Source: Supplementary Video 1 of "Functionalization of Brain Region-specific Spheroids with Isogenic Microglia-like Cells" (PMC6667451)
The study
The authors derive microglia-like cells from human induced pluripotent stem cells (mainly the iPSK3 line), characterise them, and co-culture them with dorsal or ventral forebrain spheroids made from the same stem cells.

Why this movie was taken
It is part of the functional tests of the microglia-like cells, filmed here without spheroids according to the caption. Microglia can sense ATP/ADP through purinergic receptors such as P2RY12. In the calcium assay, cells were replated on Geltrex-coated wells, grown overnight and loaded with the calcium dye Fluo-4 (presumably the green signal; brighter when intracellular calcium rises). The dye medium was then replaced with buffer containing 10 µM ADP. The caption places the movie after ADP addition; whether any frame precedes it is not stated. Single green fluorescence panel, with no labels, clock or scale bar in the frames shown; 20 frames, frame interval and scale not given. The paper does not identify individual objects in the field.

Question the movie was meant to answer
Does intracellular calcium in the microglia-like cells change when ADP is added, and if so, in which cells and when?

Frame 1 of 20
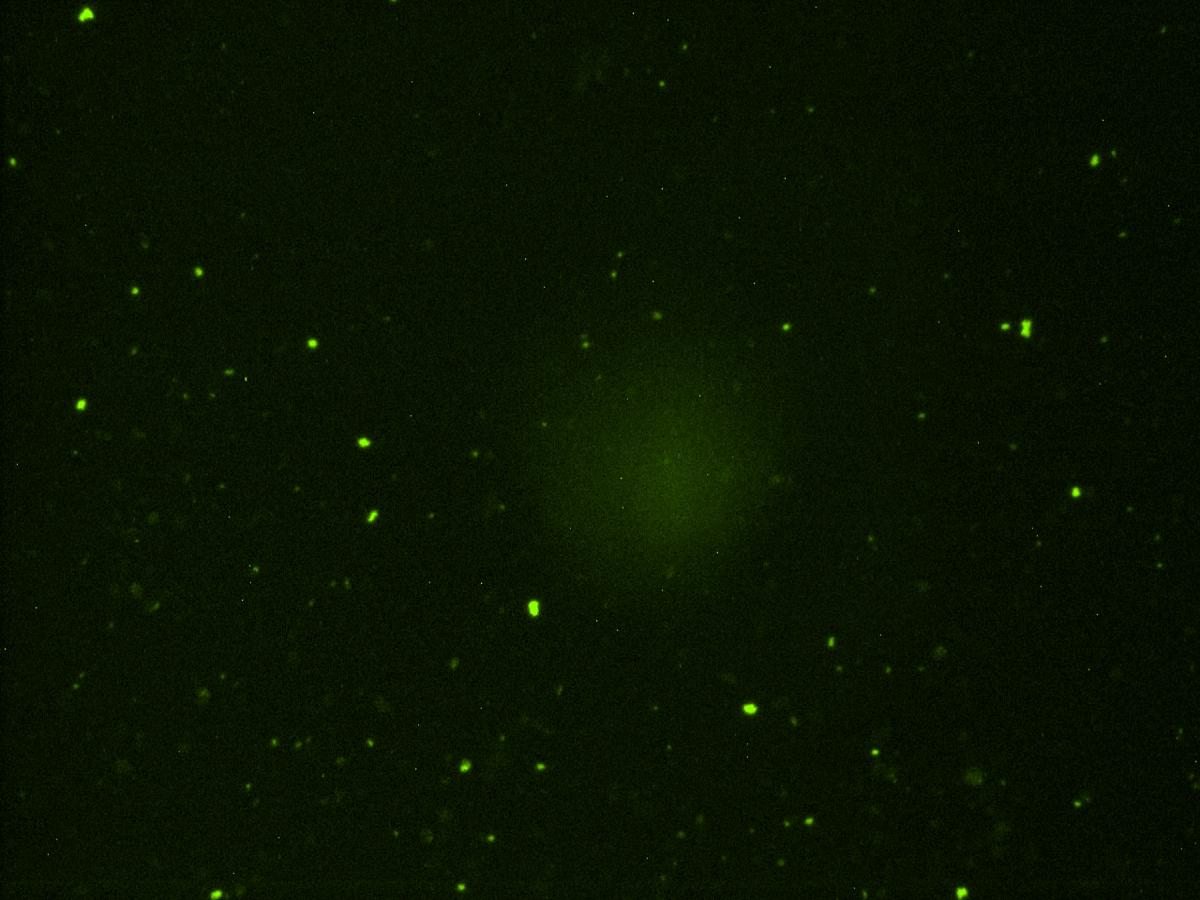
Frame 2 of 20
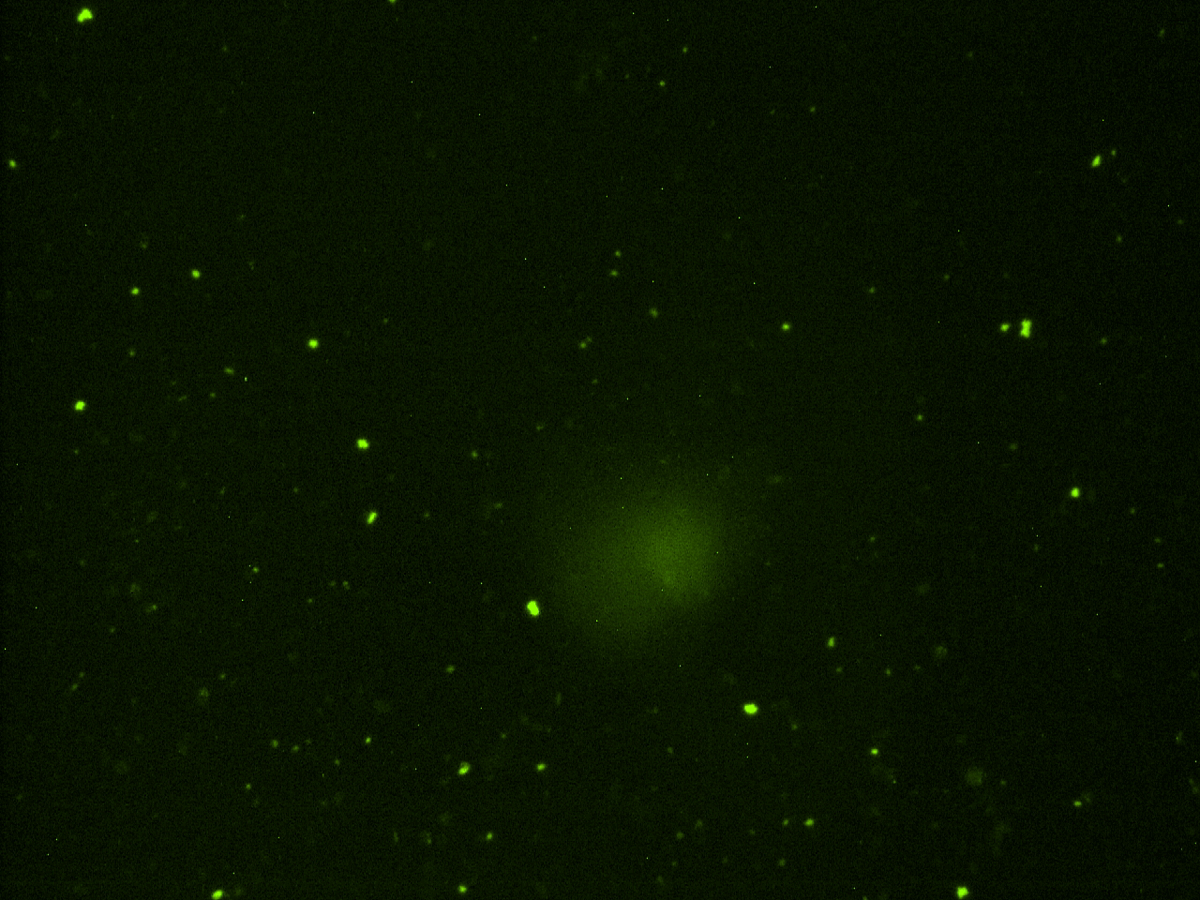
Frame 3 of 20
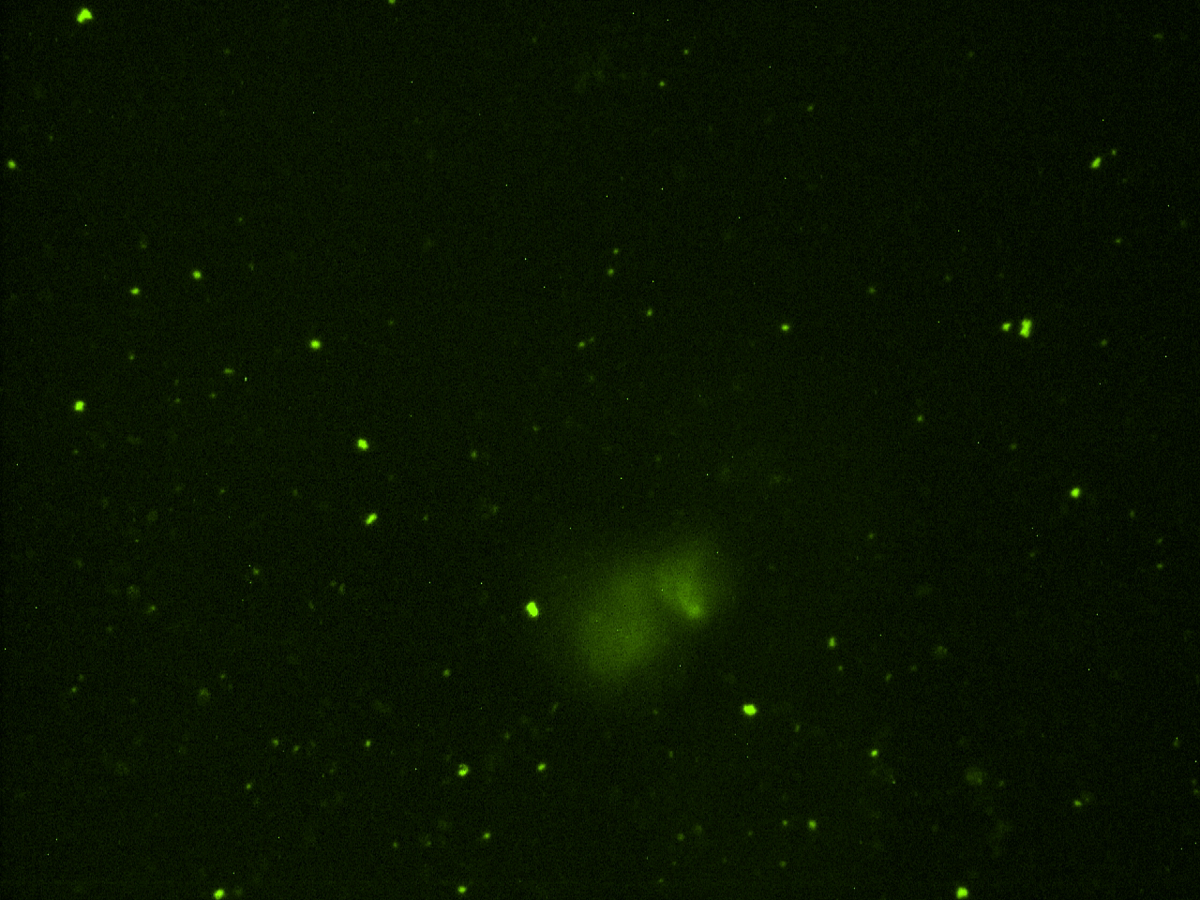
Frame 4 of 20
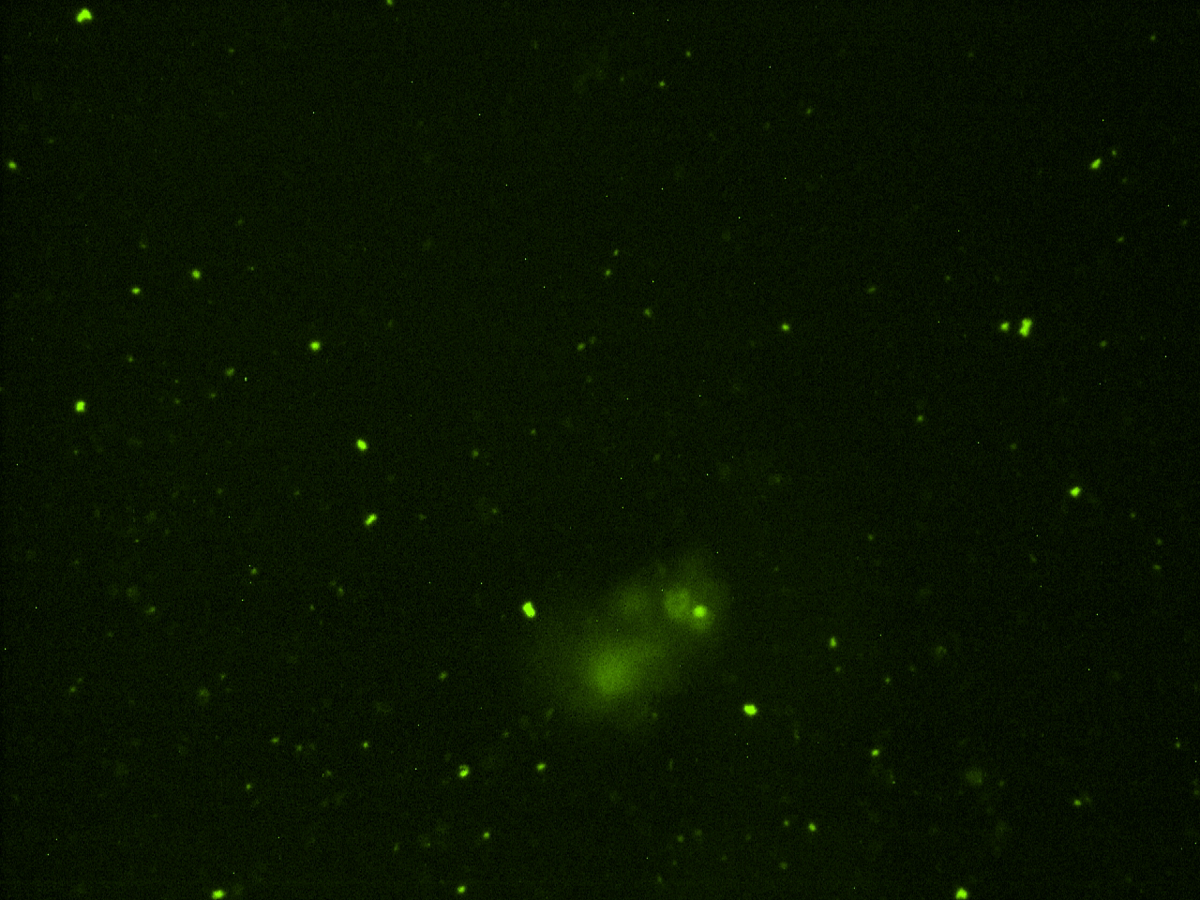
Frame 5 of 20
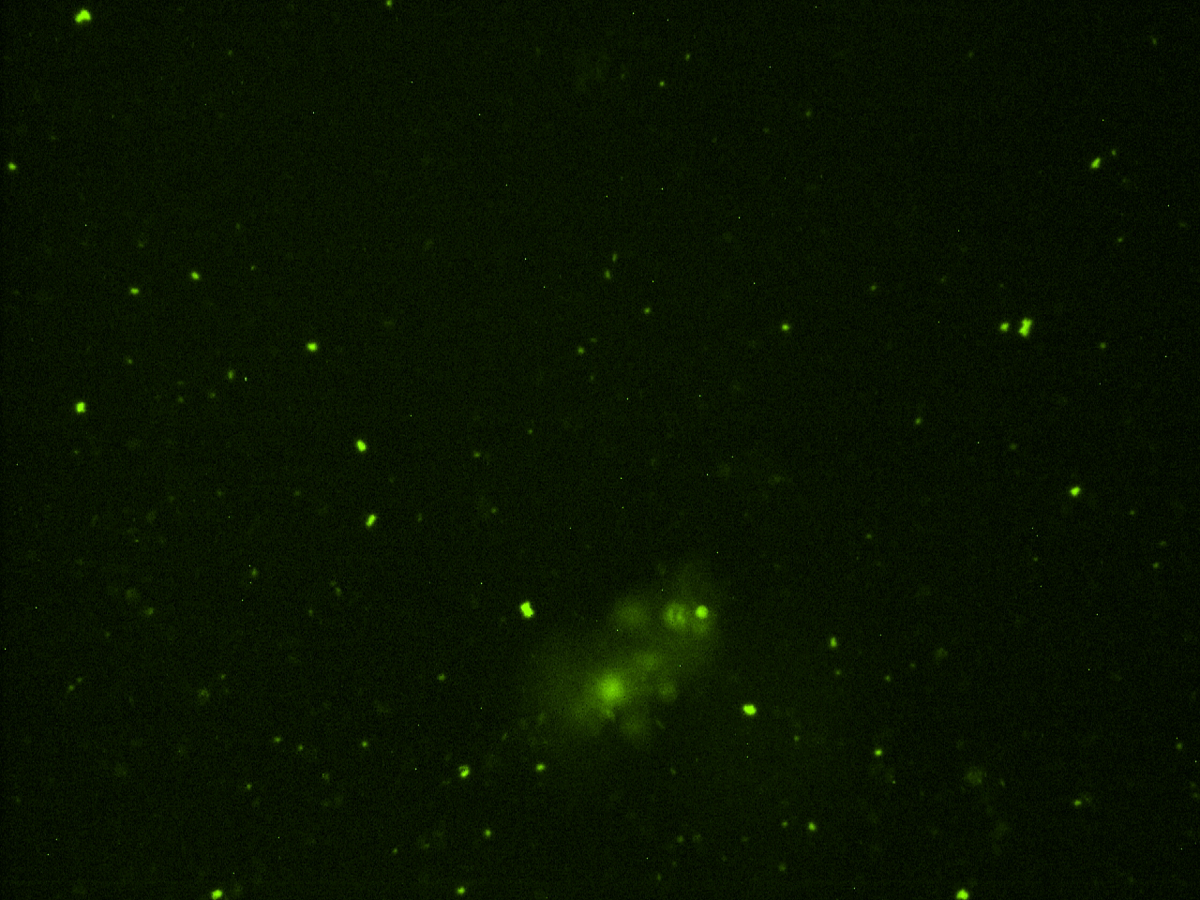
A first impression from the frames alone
No visible ADP-evoked calcium rise in a movie presented as a calcium transient; only a shared slow fade. Seen: no settled body clearly switches on, the bright and faint bodies keep their ranking, and the bright ones dim together by roughly a tenth according to the notes. Known: in other human stem-cell-derived microglia, ADP acts through P2RY12/P2RY13 to give a fast peak and then a raised level. Inference: the movie may start after the peak, sample too slowly, or show poorly responding or damaged cells. A declining plateau and bleaching would look alike. The mismatch with the caption makes this the main result to re-examine.

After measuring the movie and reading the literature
Calcium movie shows fading, not switching on
In a film offered as showing human stem-cell-derived microglia responding to ADP with a calcium signal, 0 of 21 measurable bright bodies rose more than 8% above their starting brightness and 18 of 21 faded, but with no frame known to precede ADP the film neither shows nor rules out a response.

What cannot be tested comes first: the movie has no frame known to precede ADP, no clock, no vehicle control, no blocker and no sister movie. It therefore cannot say whether these cells responded, nor why they fade.

Microglia sense ADP through P2Y12 and P2Y13. Human stem-cell-derived microglia answer with a fast peak and then minutes of raised calcium, or a rise that returns to baseline. The source paper cites this movie for such a transient.

The first reader's observation holds for the bright bodies. None of 21 rose more than 8% above its starting level in any three-frame mean. Eighteen of 21 faded, median late/early 0.89, and brightness order was kept (Spearman 0.97). The limit is sensitivity: tumbling makes brightness flicker both ways (7 upward and 6 downward steps above 0.1), so brief rises below about 50% could be missed, and more easily in the nine saturated bodies. Two bodies with steps of 0.21 change shape as they turn, which probably explains them but does not exclude calcium. Faint patches have a small early bump, 3.4 to 4.2 grey levels, too weak to interpret.

'Settled' is wrong for most: 13 of 21 move at least 3 pixels, several rotate, and a large cluster sinks into focus in frames 1-6. I infer that fluid was recently disturbed and that some bright bodies are loose cells or debris. Their identity is unknown.

The best reading is a clip that starts after any response. The paper's plate-reader trace steps once near 300 s and stays flat for about 400 s, so later filming would show no rise. The fade runs at an even pace and is not different in fixed and moving bodies. Bleaching or dye loss is the simplest cause, since probenecid was omitted from the ADP buffer, but falling calcium would look the same.

Fig. 6Ci adds a caution. The step coincides with replacing the dye solution, decays in none of five groups, and is about as large in the one group without microglia as in microglia alone. The S8 caption also says both controls responded immediately, but its image could not be opened. Neural cells may respond to ADP too, so a swap artefact is possible, not shown.

Conclusion: the movie alone does not demonstrate an ADP-evoked transient and does not disprove one. This is a recording limit with ordinary fading, not new biology.

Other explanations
1. Many of the bright bodies are dead cells or debris with constant dye signal (about 45%; compatible with the main explanation). For: compact, 9 of 21 saturated, 13 of 21 moving, several rotating; the paper's marker-positive cells in Fig. 1C look larger and spread, though the movie has no scale. Against: 8 of 21 are fixed; no viability or identity marker; the published MG calcium still shows similar bright dots.
2. Slowly falling ADP-evoked calcium contributes to the fade (about 20%). For: iPSC-microglia keep raised calcium for minutes. Against: fixed and moving bodies fade alike, though loose living cells could respond too; no calcium-specific control.
3. Cells present but unresponsive to 10 uM ADP (about 15%). For: no rise above 8% in 21 of 21. Against: no baseline; Fig. 6Ci plots an MG step.
4. Responses missed by slow sampling or by being weak (about 15%). For: frame interval unknown; rises under about 50% that are brief can be missed; faint patches have a small early bump. Against: no lasting rise in the bright bodies.
5. Focus or lamp drift (about 10%). For: half-maximum area falls 6-10% and background falls. Against: loss of focus should widen the bodies.

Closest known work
Nearest: PMC8906810 (opened at passages): human iPSC-microglia, Fluo-4/Fura-red; 2.5 uM ADP gives a fast peak then minutes of elevation through P2Y12/P2Y13 and Orai. Same cell kind, ligand and dye; differs in having a pre-ADP baseline, a ratio dye, single-cell traces and inhibitors. It makes a flat post-peak level ordinary. What is left as new is only the measurement that this particular movie contains no rise.
PMC6667451 (source, opened): its plotted plateau fits a flat late clip; the text calls it a transient.
PMC9618131 (opened at passages): stem-cell microglia rise with ADP and return to baseline, macrophages do not respond; ionomycin included.
PMC6885849, PMC5470330, PMC2774619, opened at passages: nothing matching.
PMC7883449 (not opened; abstract): ATP-evoked calcium in human microglia.

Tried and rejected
Automatic tracks of 138-184 specks swap onto passing particles; their rises and movements were discounted. Dim-patch selection on late frames gave a false doubling; replaced by even early/late selection. The first spike detector found a doubling only 81% of the time and was replaced. My earlier claim that 20% rises are found at least 96% of the time was withdrawn: it used a threshold that real tumbling also crosses (7 up, 6 down of 21); the stricter figure is about 50%. Red channel clips with green, so it is no unsaturated copy. Cluster brightening in frames 1-6 is settling and focus.

